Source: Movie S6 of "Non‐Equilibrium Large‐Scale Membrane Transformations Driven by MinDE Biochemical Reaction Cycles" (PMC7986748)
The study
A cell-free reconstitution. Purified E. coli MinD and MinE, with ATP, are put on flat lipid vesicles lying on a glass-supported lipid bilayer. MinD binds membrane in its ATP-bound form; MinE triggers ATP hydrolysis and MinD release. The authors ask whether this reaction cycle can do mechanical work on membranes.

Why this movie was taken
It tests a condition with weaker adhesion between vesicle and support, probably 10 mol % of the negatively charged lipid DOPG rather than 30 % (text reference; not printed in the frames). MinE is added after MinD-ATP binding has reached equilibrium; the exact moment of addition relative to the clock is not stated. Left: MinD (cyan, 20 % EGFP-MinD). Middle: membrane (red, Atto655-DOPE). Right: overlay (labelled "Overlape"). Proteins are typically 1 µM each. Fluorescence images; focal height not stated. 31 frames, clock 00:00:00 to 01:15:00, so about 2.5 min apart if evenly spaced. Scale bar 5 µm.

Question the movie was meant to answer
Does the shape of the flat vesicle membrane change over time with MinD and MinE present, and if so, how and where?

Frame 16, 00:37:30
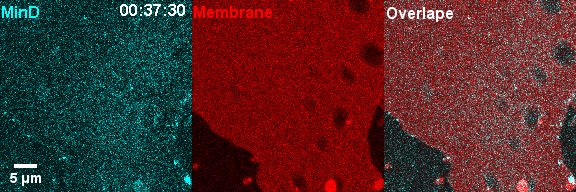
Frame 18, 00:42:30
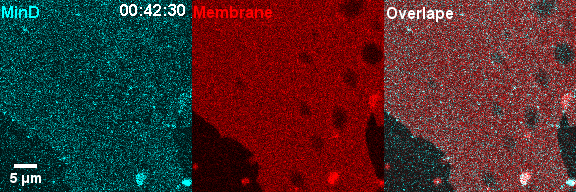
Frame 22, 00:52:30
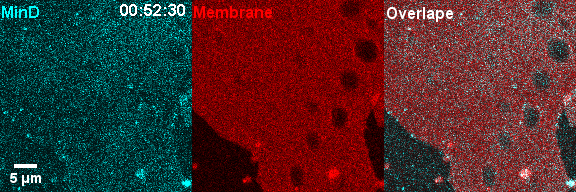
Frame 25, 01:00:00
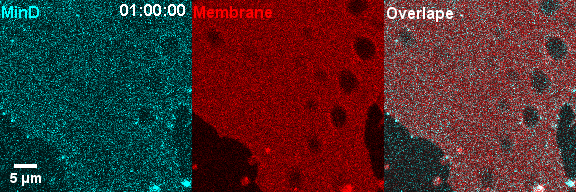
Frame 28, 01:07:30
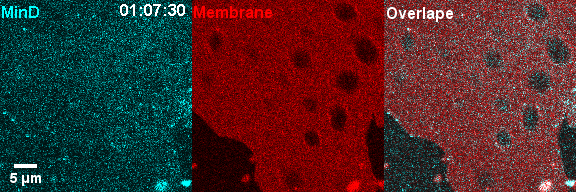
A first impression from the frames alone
Small patches seem to switch between a contracted, dark, MinD-rich state and a broader, paler, MinD-poor state. In the frames, MinD gathers on a small compact patch in the middle of the sheet at 00:40:00, and on the lower-middle patch at 00:57:30 when that patch is small and dark. The overlay suggests it does so on the lower-middle patch again at 01:07:30, when it is again compact and dark while MinD has left much of the sheet. At 01:00:00 and 01:05:00 the same patch is paler or elongated and no longer stands out in MinD. An open hole should not hold more MinD than both sheet and gap. My inference is that curved or nearly closed bud membrane holds MinD, or cycles out of phase with the sheet, so that bud shape and MinD load change together. The larger patches stay MinD-poor, so any such coupling would depend on size. There are only three events, in noisy single-plane images.

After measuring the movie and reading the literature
Small membrane patches briefly become rich in MinD
In one movie, three of nine followed dark patches on a membrane sheet briefly held 40-50% more of the bacterial protein MinD than the sheet around them, but this was not tied to the patch becoming smaller, and a repeating cycle could not be followed.

MinD binds and leaves membrane in cycles, here on a weakly adhered flat vesicle that raises buds. In one imaging plane a bud should appear as a dye-poor patch. The first reader saw small patches switch between a small, dark, MinD-rich state and a broader, paler, MinD-poor one.

First, what failed. No relation was found between MinD excess and patch area across nine tracked patches (rho -0.09, permutation p 0.29). A relation to dye darkness exists (rho -0.40) but large patches share it, so it is not special to small ones. Only 1 of 3 named events is clearly small, dark and MinD-rich together. An extra event, on the left at 00:37:30, was MinD-rich (1.48, z 5.8) while neither small nor dark. A contraction switch is therefore not supported.

The MinD excess itself is real in 2 of 3 named events. The middle patch at 00:40:00 held 1.49 times its ring and the lower-middle patch at 00:57:30 held 1.41 times, with no sheet position as high in those frames; both were much lower one frame later. Part of the ratio comes from a low surrounding sheet, but MinD inside also rose. With the left patch, 3 of 9 tracked patches show a clear excess and 6 never do. Patches above 250 px are MinD-poor.

Are patches timed independently of the sheet? In the same frame one can be rich and another depleted, which argues against a whole-field focus shift. But raw MinD inside varies no more than in sheet discs, and low correlation with the surroundings is also found at 4 of 4 gap positions. A blind search found 60 strong MinD blobs, only 6 on dye-poor spots. Frames are 2.5 min apart, so no cycle can be followed. In Movie S5, at 2 s per frame, 3 of 4 dye-poor holes swing smoothly to 2.3-3.8 times ring MinD, one peaking about once a minute; the fourth does not, and area gives mixed signs. Those holes may not be buds.

The paper reports bud growth, and its Figure 4c already pictures small MinD-bright buds beside hollow large ones; S8 and S10 show MinD-filled buds. No MinD timing in single buds was found in what I read. Min-linked shape cycles in liposomes are known (PMC6823393). What remains new is narrow: individual small patches gain and lose excess MinD.

Partly independent Min timing in small buds is my best reading, at about 0.45. Where the MinD sits, and whether bud height changes with it, is untested; fast z-stacks of single buds would decide.

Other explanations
1. Steady patch MinD beside an oscillating sheet: about 0.2. For: ratio falls as ring MinD rises (rho -0.56, partly forced by the denominator); raw inside sd is ordinary (3.5-6.9; discs 6.1-10.2). Against: inside MinD itself rose to 85 at f17 and f24.

2. Focus or local bud-height change showing more of an out-of-plane MinD-filled bud: about 0.15. For: MinD tracks dye darkness in large patches too; frame means correlate (rho -0.42, p 0.03); at f17 most patches rise together; f24 is among the sharpest frames (0.266, range 0.219-0.266). Against: opposite signs in one frame at f16 and f24 exclude a whole-field shift as the only cause. A local change in height is not excluded and could explain the depth relation.

3. Noise or choice of striking frames: about 0.1. For: the blind search; 5 of 356 above z 3. Against: z 5.0-5.8, no control as high, over-dispersion in mid-size patches, smooth swings in Movie S5.

4. Open hole showing waves on the lower bilayer: about 0.1, all or part. For: gaps also decorrelate. Against: gap MinD peaks at 0.90-1.00 of adjacent sheet in 3 of 4 positions and 1.12 in the fourth, below the events.

Curvature preference alone would give the static size dependence of Fig 4c but not loss from the same patch; no test was possible.

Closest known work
Nearest, opened: PMC7986748 (source). Same: same system; MinD-bright small buds and hollow large ones are already pictured. Left as new: only that an individual small patch can gain and lose the excess between frames, in 3 of 9 patches.

PMC6823393 (passages opened). Same: membrane shape changes together with Min binding, cyclically, in liposomes. Differs: closed liposomes with Min inside; no buds on a sheet.

PMC8175580 (search abstract only, not opened): Min dynamics depend on chamber height; a lead for why a bud might be timed differently. PMC7659017 (search abstract only, not opened): theory of pattern formation with shape feedback, not specific to Min.

Eight searches or fewer pages do not prove absence: checks returned no paper on MinD timing in single buds.

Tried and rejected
First segmentation run returned no output and was replaced. Area coupling: none. Whole-field focus shift: rejected as sole cause, local height change not excluded. Low inside-ring correlation: not used as proof, because 4 of 4 gap positions show it too. Ratio versus ring MinD: not used, since the ring is the denominator. Blind blob search: did not pick out dye-poor spots (6 of 60, about 4 expected). Event f28: too weak alone. One low patch gave depth versus ratio rho -0.98 before detrending (n=10); not used because of time trends and selection. Movie S5 shape tests: mixed signs.

